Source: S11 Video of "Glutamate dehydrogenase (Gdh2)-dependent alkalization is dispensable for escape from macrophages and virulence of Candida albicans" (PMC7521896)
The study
The authors inactivate GDH2, which encodes a mitochondrial enzyme that releases ammonia from glutamate, and compare mutant and wildtype fungus in culture, with mouse macrophages and in infected animals.

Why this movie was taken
It is one of a set monitoring the pH around fungal cells put with macrophages. Here gdh2-/- C. albicans (strain CFG279), labelled with the dye pHrodo Red and coated with anti-Candida antibody, are added to RAW264.7 mouse macrophages at a high ratio, 6 fungal cells per macrophage. pHrodo is brighter at lower pH; its intensity is shown with a rainbow colour scale (apparently blue low, through green and yellow, to red and white high) over a grey DIC image. The macrophages are not labelled. Single panel, 20X, in HBSS (pH 7.4) at 37°C. The printed clock runs from 0 to 253 min, about 2 min per frame. Scale bar 50 µm.

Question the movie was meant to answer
With many fungal cells per macrophage, does the pHrodo signal change over time, and if so, when and where?

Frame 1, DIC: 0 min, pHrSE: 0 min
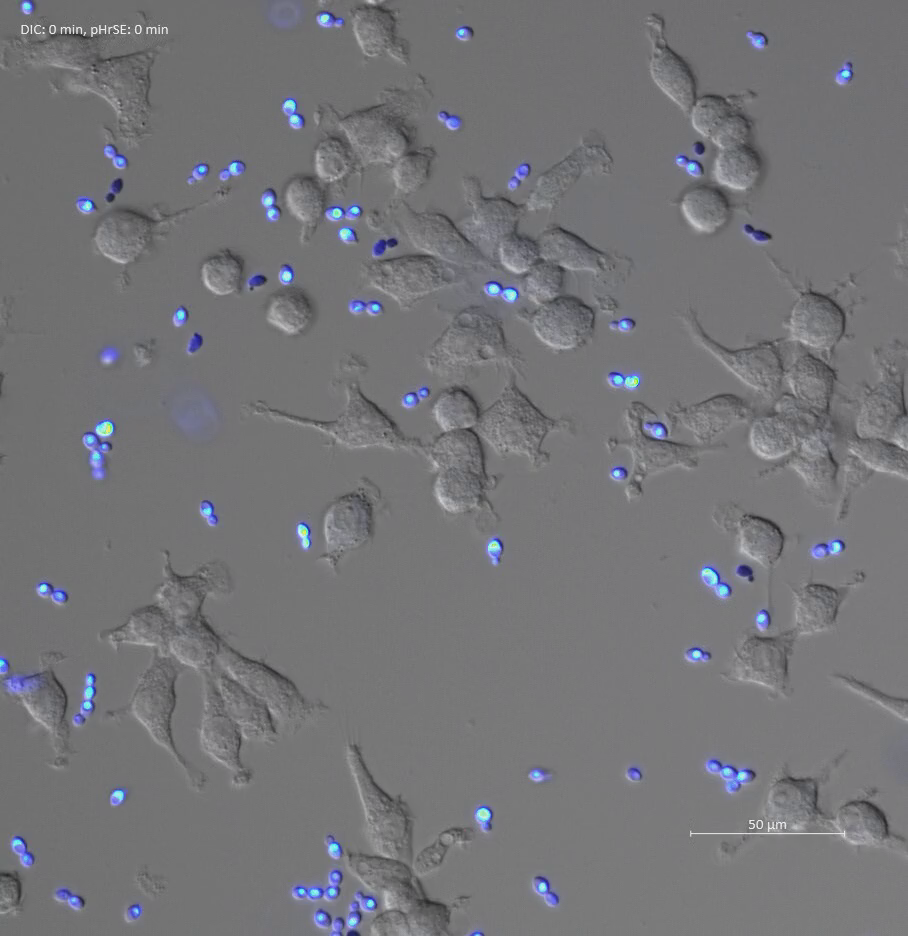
Two cell types meet here: RAW264.7 macrophages, seen by DIC as large rounded or spread cells with long processes, and *C. albicans* yeast whose pHrodo label makes each one a pH reporter. Antibody on the fungal wall should engage macrophage Fc receptors, which drive actin-based engulfment. From other work, the new phagosome then fuses with endosomes and lysosomes while V-ATPase pumps in protons, so a swallowed yeast should brighten. *C. albicans* can resist this by growing hyphae that stretch the phagosome membrane, and ammonia released from amino acids has been proposed to neutralise the compartment. These cells lack Gdh2, so the movie tests what happens to phagosomal pH without that ammonia source, when each macrophage may have to acidify several cargoes.

At time zero, infection has barely begun. Nearly all the fungi are single or budding yeast, with no clear hyphae, lying free or beside macrophages. One or two overlap a macrophage, but this view cannot tell attachment from uptake. Most signal is low, as expected in pH 7.4 medium. A few yeast are already brighter and a few very dim though they share that medium, probably from uneven labelling or fungal condition, so each cell's later change will mean more than its starting brightness.

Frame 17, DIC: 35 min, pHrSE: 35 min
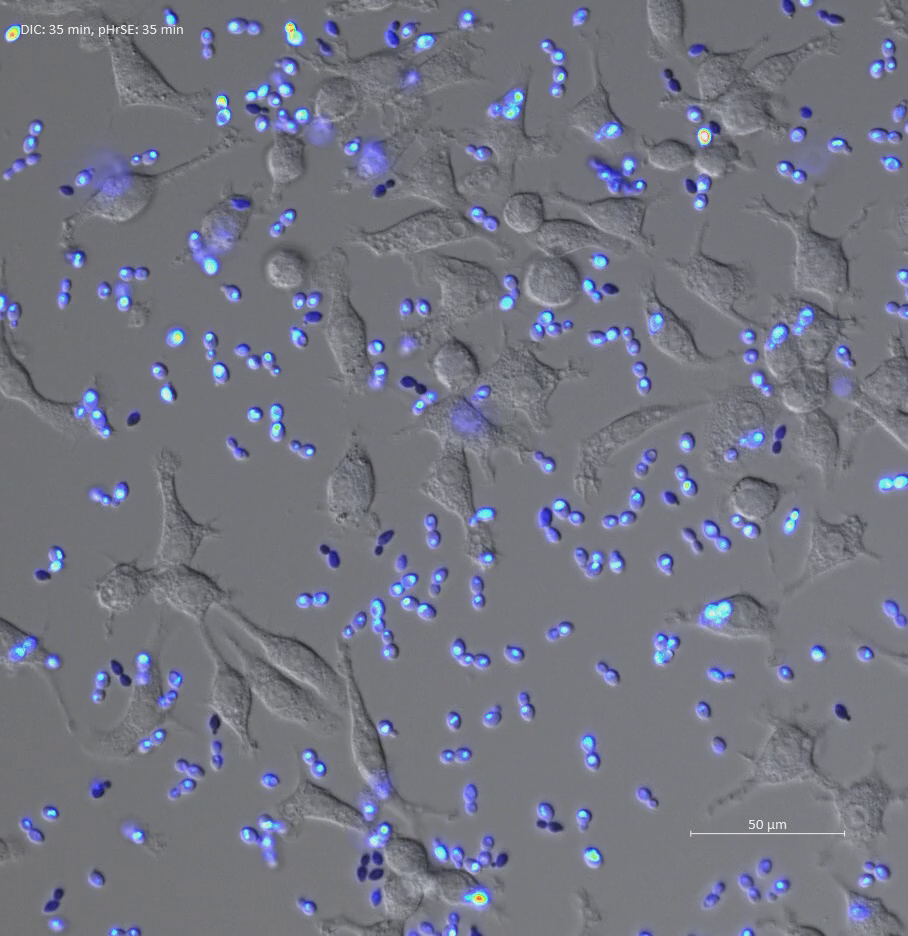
The macrophages are now meeting their fungal load, and the first uptake has probably begun. Yeast rise three- to fourfold within half an hour, far too fast for budding, so the cells are settling from suspension. Many still shift position, so they are not yet held by a macrophage. Others now sit within macrophage outlines, including a tight group of several in one cell, as expected if Fc receptors are binding the antibody coat and driving engulfment. The diffuse signal over some macrophages is probably yeast lying above focus, perhaps not yet swallowed.

Strong pHrodo signal is still rare. At the lower cluster, a dim, hazy fungus at the edge of a macrophage at 27 min becomes intense by 31 min and stays so in the same cell, which fits early phagosome acidification. The very bright yeast beside the upper right cluster is different: it was already intense while free at 27 min and reached a macrophage only afterwards, so its signal is probably heavy labelling or a damaged fungus. Most macrophage-associated yeast are only modestly bright, perhaps because their phagosomes have not yet fused with lysosomes. The fungi remain yeast, without clear hyphae.

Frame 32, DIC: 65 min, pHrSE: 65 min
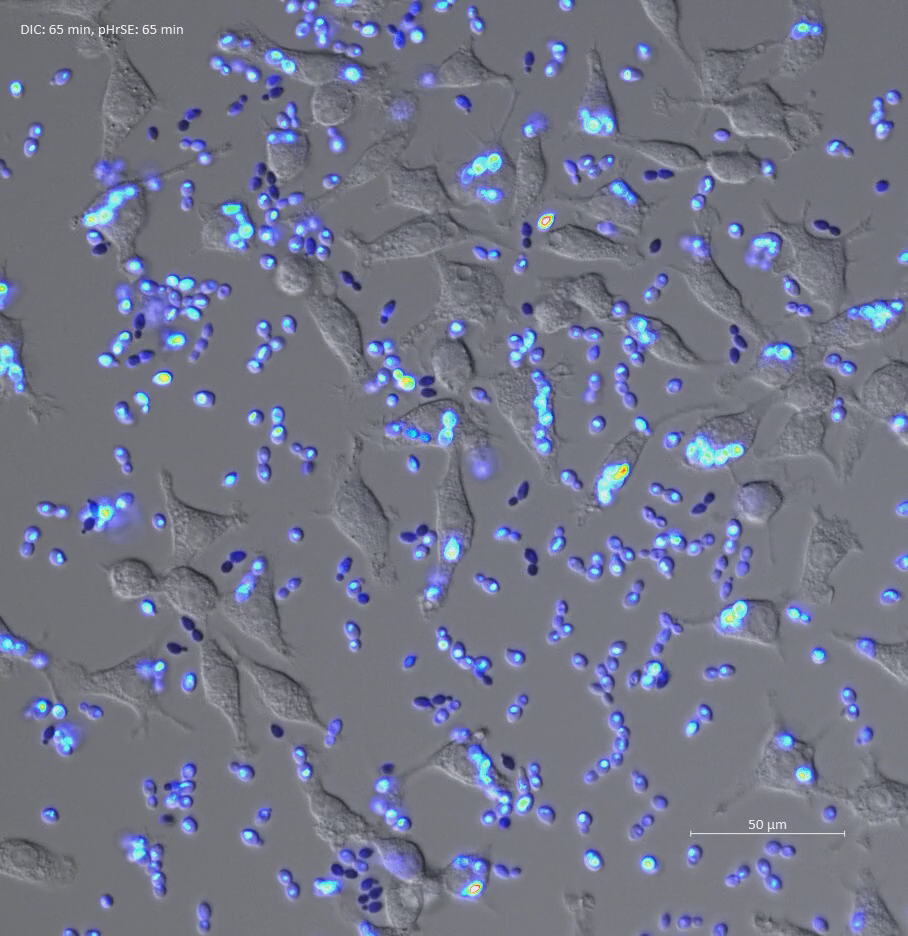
The macrophages now engulf yeast in numbers, and pHrodo rises mainly inside them, as expected if the new phagosomes are acidifying. Several cells that held few or no yeast at 35 min now contain rows or clusters. In one, a file of yeast gathers by about 51 min, then packs together and brightens by 65 min, so signal increases after capture, probably through lysosome fusion and proton pumping. Stacked yeast may add to it. Most free yeast stay dim, so the medium is not acidifying.

The response is uneven: some macrophages are heavily loaded, neighbours remain empty, and brightness varies among yeast within one cell, as separate phagosomes of different age would produce. One rounded macrophage divides, and its daughters begin to spread with little cargo.

The yeast that reached the upper right cluster already very bright slips to a neighbouring macrophage by 51 min and drifts free by 53 min, so it had only been attached. No clear hyphae have formed.

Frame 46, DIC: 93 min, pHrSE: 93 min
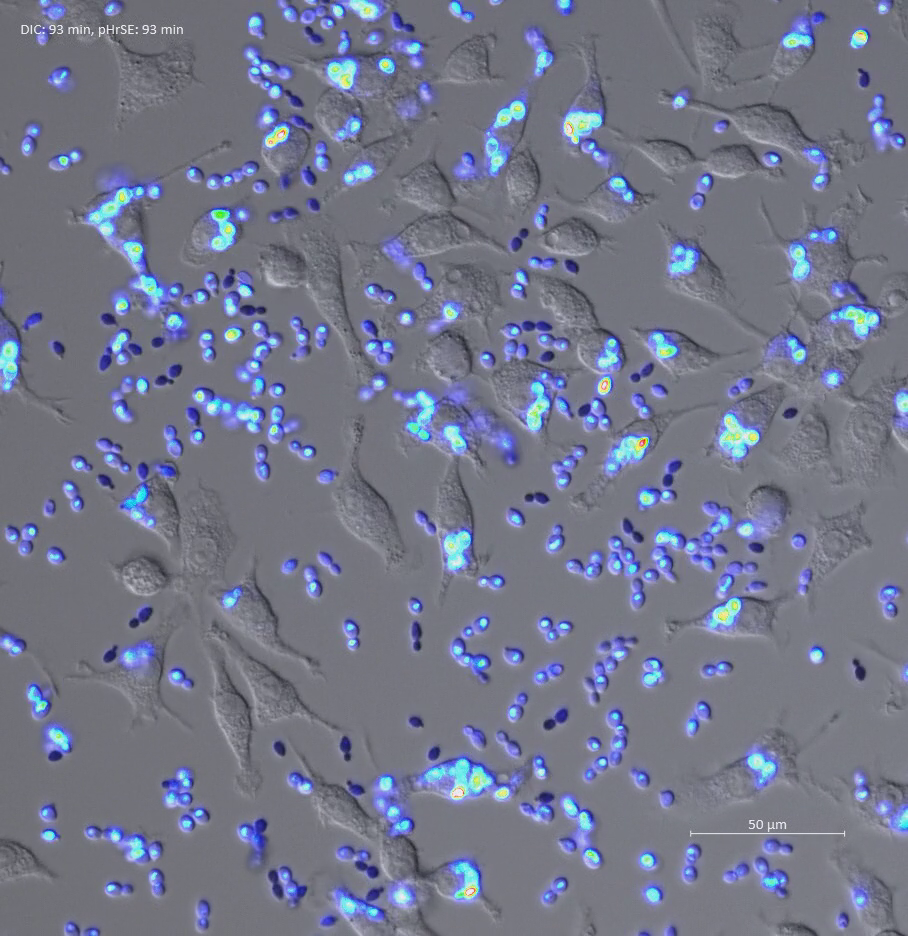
Uptake continues while the phagosomes already formed stay acidic, so loss of neutralisation is not evident by 93 min. The clearest acidification is in a rounded macrophage near the top: two yeast at its edge are modest at 81 min and become intense by about 93 min with no other yeast joining them, so crowding explains little of the rise. In the elongated central macrophage, yeast that were apart at 65 min gather into one tight group by about 75 to 79 min, then brighten. The loaded macrophage below it draws its yeast into a compact mass by 79 min, with one very intense, then stretches out again by 93 min and keeps its signal as the yeast spread. Microtubule motors probably pull phagosomes together as lysosomes fuse with them.

Several macrophages with little or no cargo at 65 min now hold yeast, so high fungal load has not stopped recruitment of new eaters, but some neighbours remain empty.

Most free yeast stay dim, but a very bright one still wanders between macrophages, so intensity alone does not prove uptake. The engulfed fungi show no clear hyphae, so hyphal stretching is not yet visibly challenging the phagosomes.

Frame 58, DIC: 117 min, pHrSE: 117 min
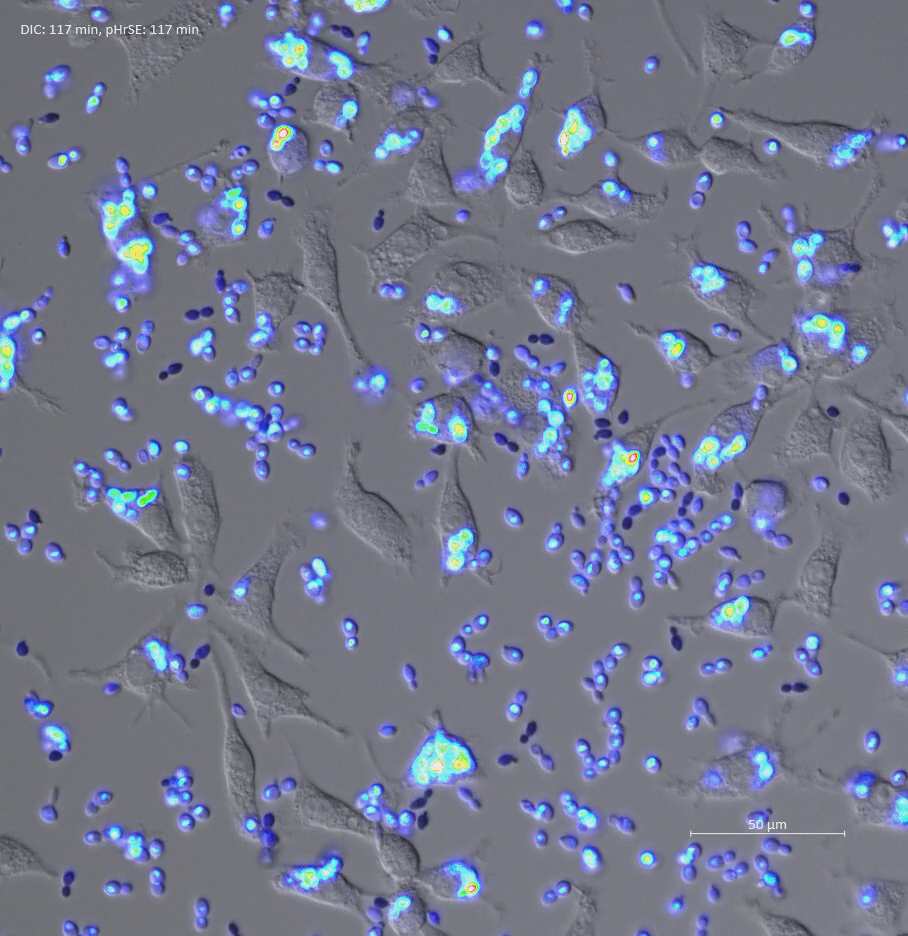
The macrophages keep eating, and acidic cargo accumulates without any general fading of signal. The heavily loaded lower macrophage pulls in its long ends and rounds up around its yeast by about 105 min, and the packed mass stays among the brightest in the field. Actomyosin contraction probably drives this, so some of the gain is crowding rather than lower pH. The loaded macrophage on the left likewise gathers its yeast into two bright groups.

In the lower-left group, uniformly dim fungi taken up by one macrophage at about 93 min are bright by 101 to 109 min while still separately outlined. Dim fungi therefore carry working dye, and acidification explains their rise better than stacking. A central macrophage empty at 93 min holds yeast from about 101 min, still only moderately bright, as expected for younger phagosomes. In one neighbour the yeast spread out and dim somewhat, which loosened stacking or focus could explain.

Most free yeast stay dim, but some begin to filament: at lower left, one shows a bud-like tip at about 101 min and a distinct germ tube of roughly 7 µm by 117 min, without pHrodo signal. The very bright free yeast lies lodged between macrophages. Engulfed yeast show no clear hyphae.

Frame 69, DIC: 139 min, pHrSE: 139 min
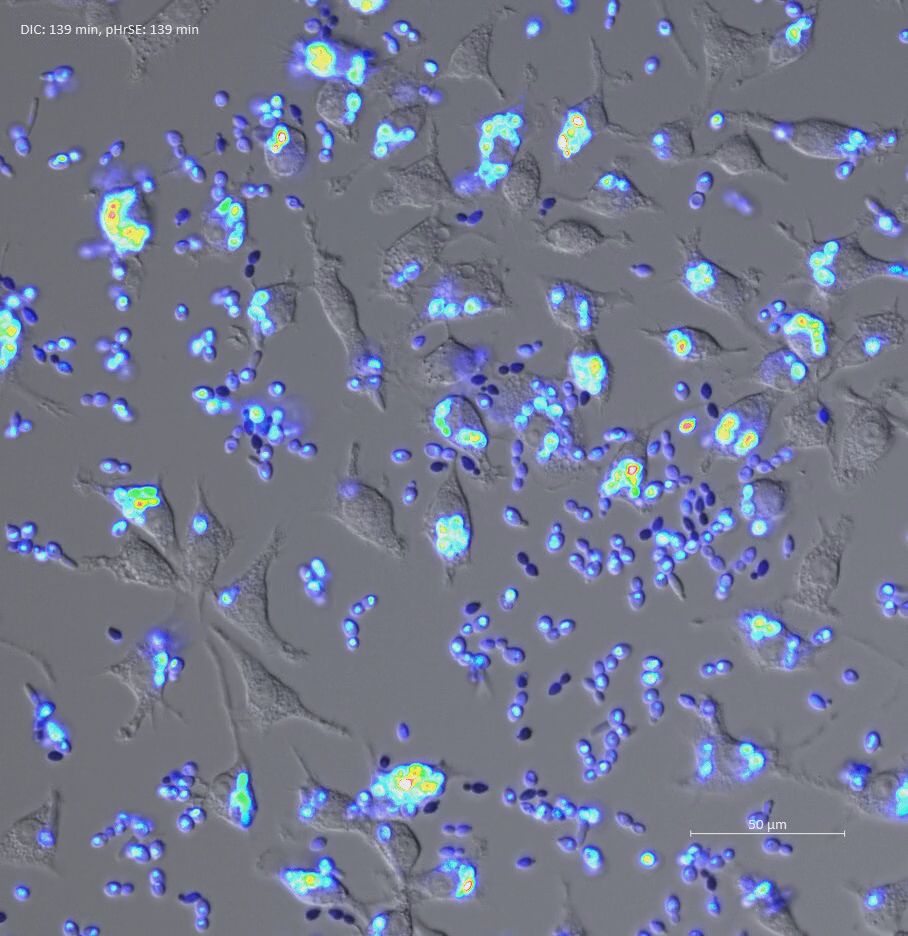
The macrophages consolidate acidic cargo and still catch new prey, and here acidification can be followed fungus by fungus. The slender lower-left macrophage touches three uniformly dim fungi at 117 min and draws them up along its side by about 123 min. They then brighten one after another until about 131 min while their outlines stay separate. Separate phagosomes fusing with lysosomes within minutes of each other would do this; stacking would not.

Older loads still move. On the left, the two groups in one macrophage merge into a single crescent by about 131 min and brighten. The central macrophage next to the yeast crowd packs its load into a compact, brighter mass, where stacking adds signal.

At lower left a macrophage engulfs a filamenting fungus. The free germ tube is roughly 10 µm long at 129 min; the macrophage reaches the yeast body by 133 min, pulls it in first, and encloses nearly all the tube by about 139 min, beside its nucleus. The body is still dim, as expected before lysosome fusion.

The very bright wandering yeast drifts past several macrophages without being held. Most free yeast stay dim.

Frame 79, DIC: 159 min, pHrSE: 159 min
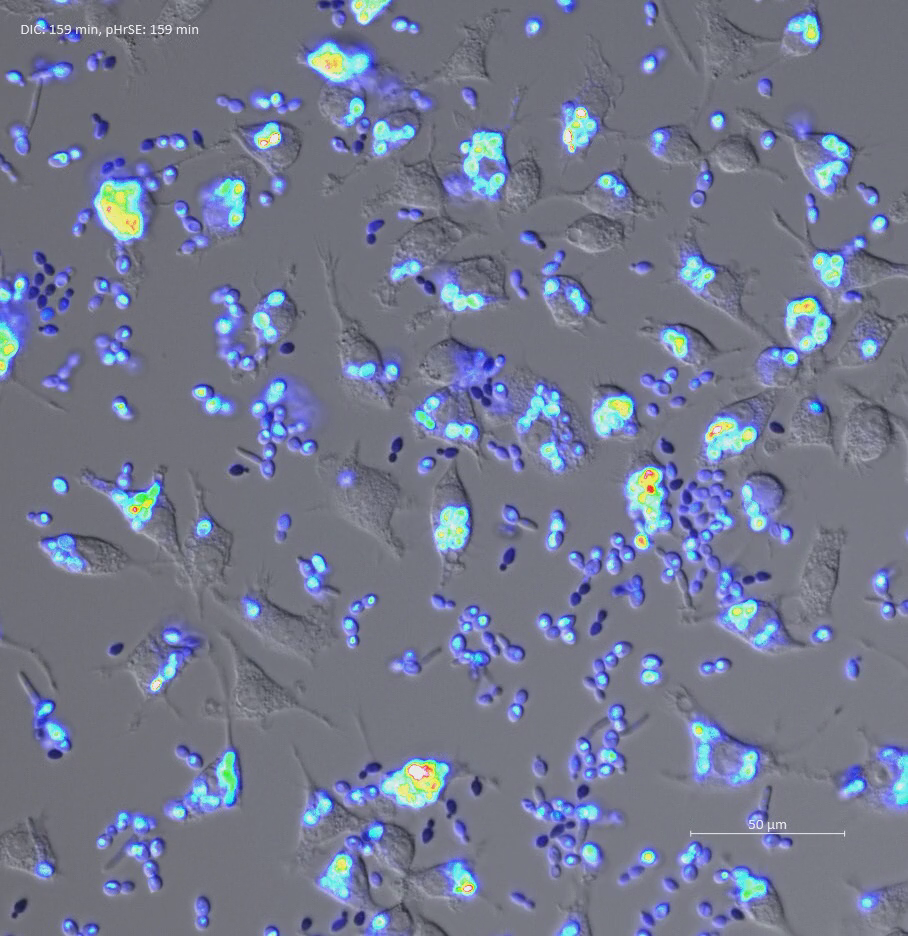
The macrophages keep their cargo acidic and still take up more, while germ tubes lengthen on fungi left outside. The filamenting fungus swallowed at lower left now acidifies: its yeast body, dim at 139 min, is clearly brighter by about 159 min, with its dark tube still lying beside the host nucleus. It is alone there, so crowding is not the cause, and an enclosed germ tube has not prevented acidification.

A macrophage empty at 139 min, in the lower-left group, reaches toward nearby yeast and holds several at its leading end by 159 min. The slender lower-left macrophage spreads over the adjacent cluster. The loaded cell beside the yeast crowd rearranges its cargo, dips near 151 min, then elongates and brightens. The very bright wandering yeast touches its lower end, but the core farther up gains signal too, so that yeast is not the whole cause.

Phagosomes keep rearranging: the left macrophage's crescent fills into a compact mass, while a crescent on the right becomes a ring, probably around the nucleus.

More free fungi carry distinct germ tubes, dark in pHrodo, probably because wall made after labelling carries no dye. None visibly bursts its host.

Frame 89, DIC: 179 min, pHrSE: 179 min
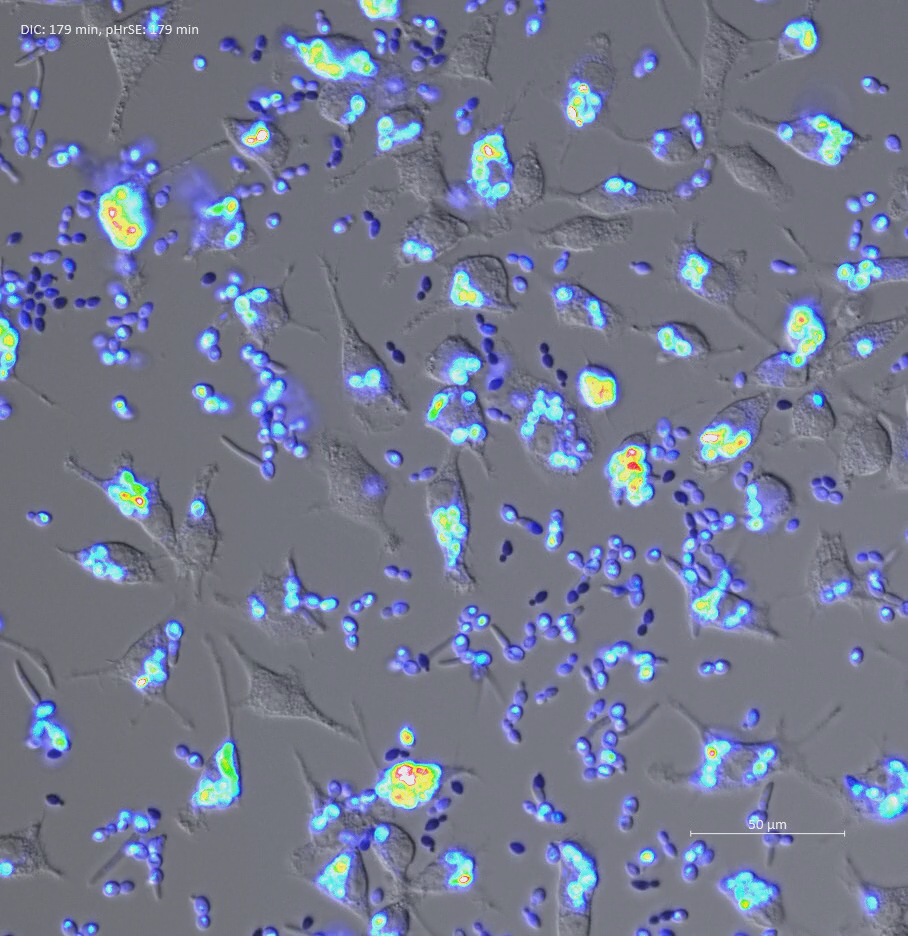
The macrophages still acidify and concentrate their cargo after almost three hours, with no general loss of signal, so failed proton pumping or neutralisation is not evident even at this load. The central macrophage left of the yeast crowd rounds up and packs its yeast into one intense mass. Its neighbour beside the crowd stays intense after the very bright wandering yeast leaves at about 161 min, so that yeast was not caught. The ring in the right-hand macrophage opens and collapses into a compact group, showing that phagosomes are still being moved.

Recruitment continues. A central macrophage under hazy yeast shows a distinct bright group by 173 min, probably early acidification, though yeast dropping into focus would add to it. A previously empty macrophage near the crowd now holds a few yeast, still modest in signal.

The macrophage below the crowd catches fungi that have already filamented. From about 165 min it spreads over germ-tube-bearing cells at the crowd's edge; by 179 min a yeast body within its outline is brighter while its dark tube still projects. The tube grew before capture, so this is partial engulfment rather than escape. Elsewhere free germ tubes lengthen.

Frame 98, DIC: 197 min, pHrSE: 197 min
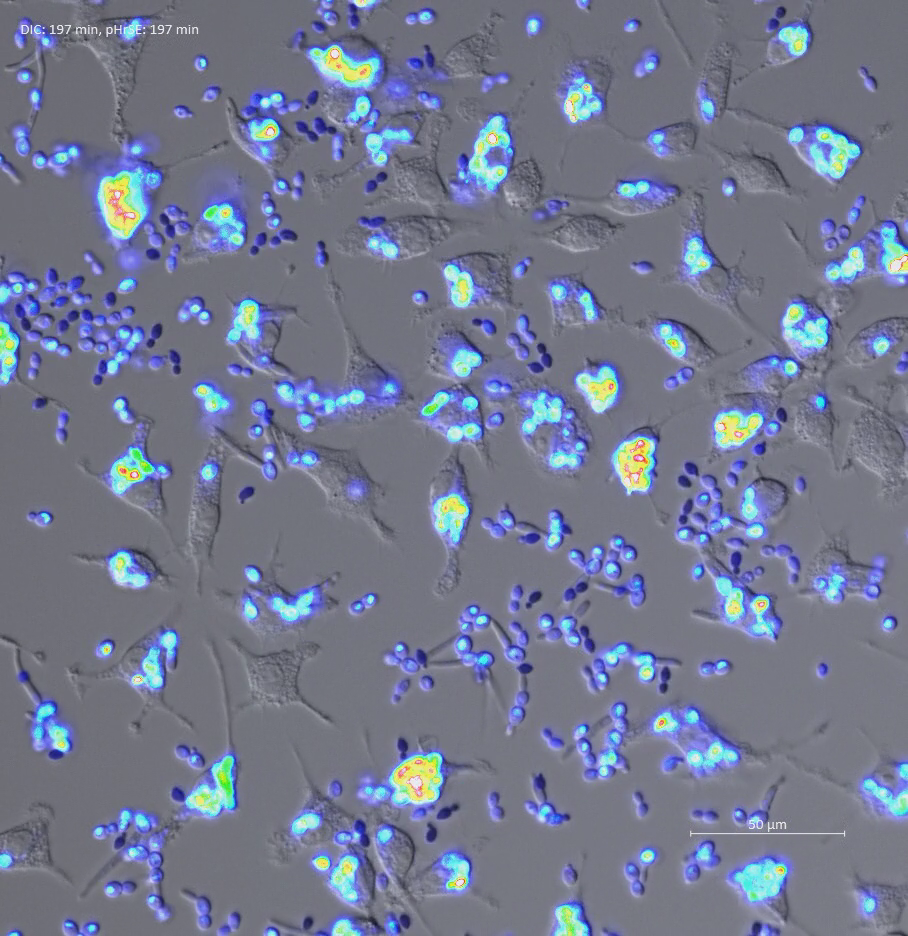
The macrophages keep eating past three hours, and the acid signal holds in most loaded cells. The broad macrophage left of centre, with almost no cargo at 179 min, has a yeast at its edge by about 185 min, then stretches a long arm toward the neighbouring yeast chain. Between 195 and 197 min that chain swings into a line over the slender macrophage above it, probably by adhesion and actomyosin pulling; internalisation is not yet clear.

The macrophage below the yeast crowd holds a mixed load. One separately resolved yeast becomes intense by 197 min, so further acidification is likelier than packing, and a thin signal-bearing rod now runs from it inside the cell, probably a short filament within an acidic phagosome. Dark germ tubes still project from the same macrophage. The central spindle-shaped cell packs its yeast into a brighter group. On the right, one intense cluster spreads through its host and dims. Because yeast separate as signal falls, reduced stacking or focus explains this better than neutralisation, though some local pH rise cannot be excluded.

The growing patch of yeast at far left stays dim, fitting neutral medium and cells drifting in. No hypha visibly bursts a loaded macrophage.

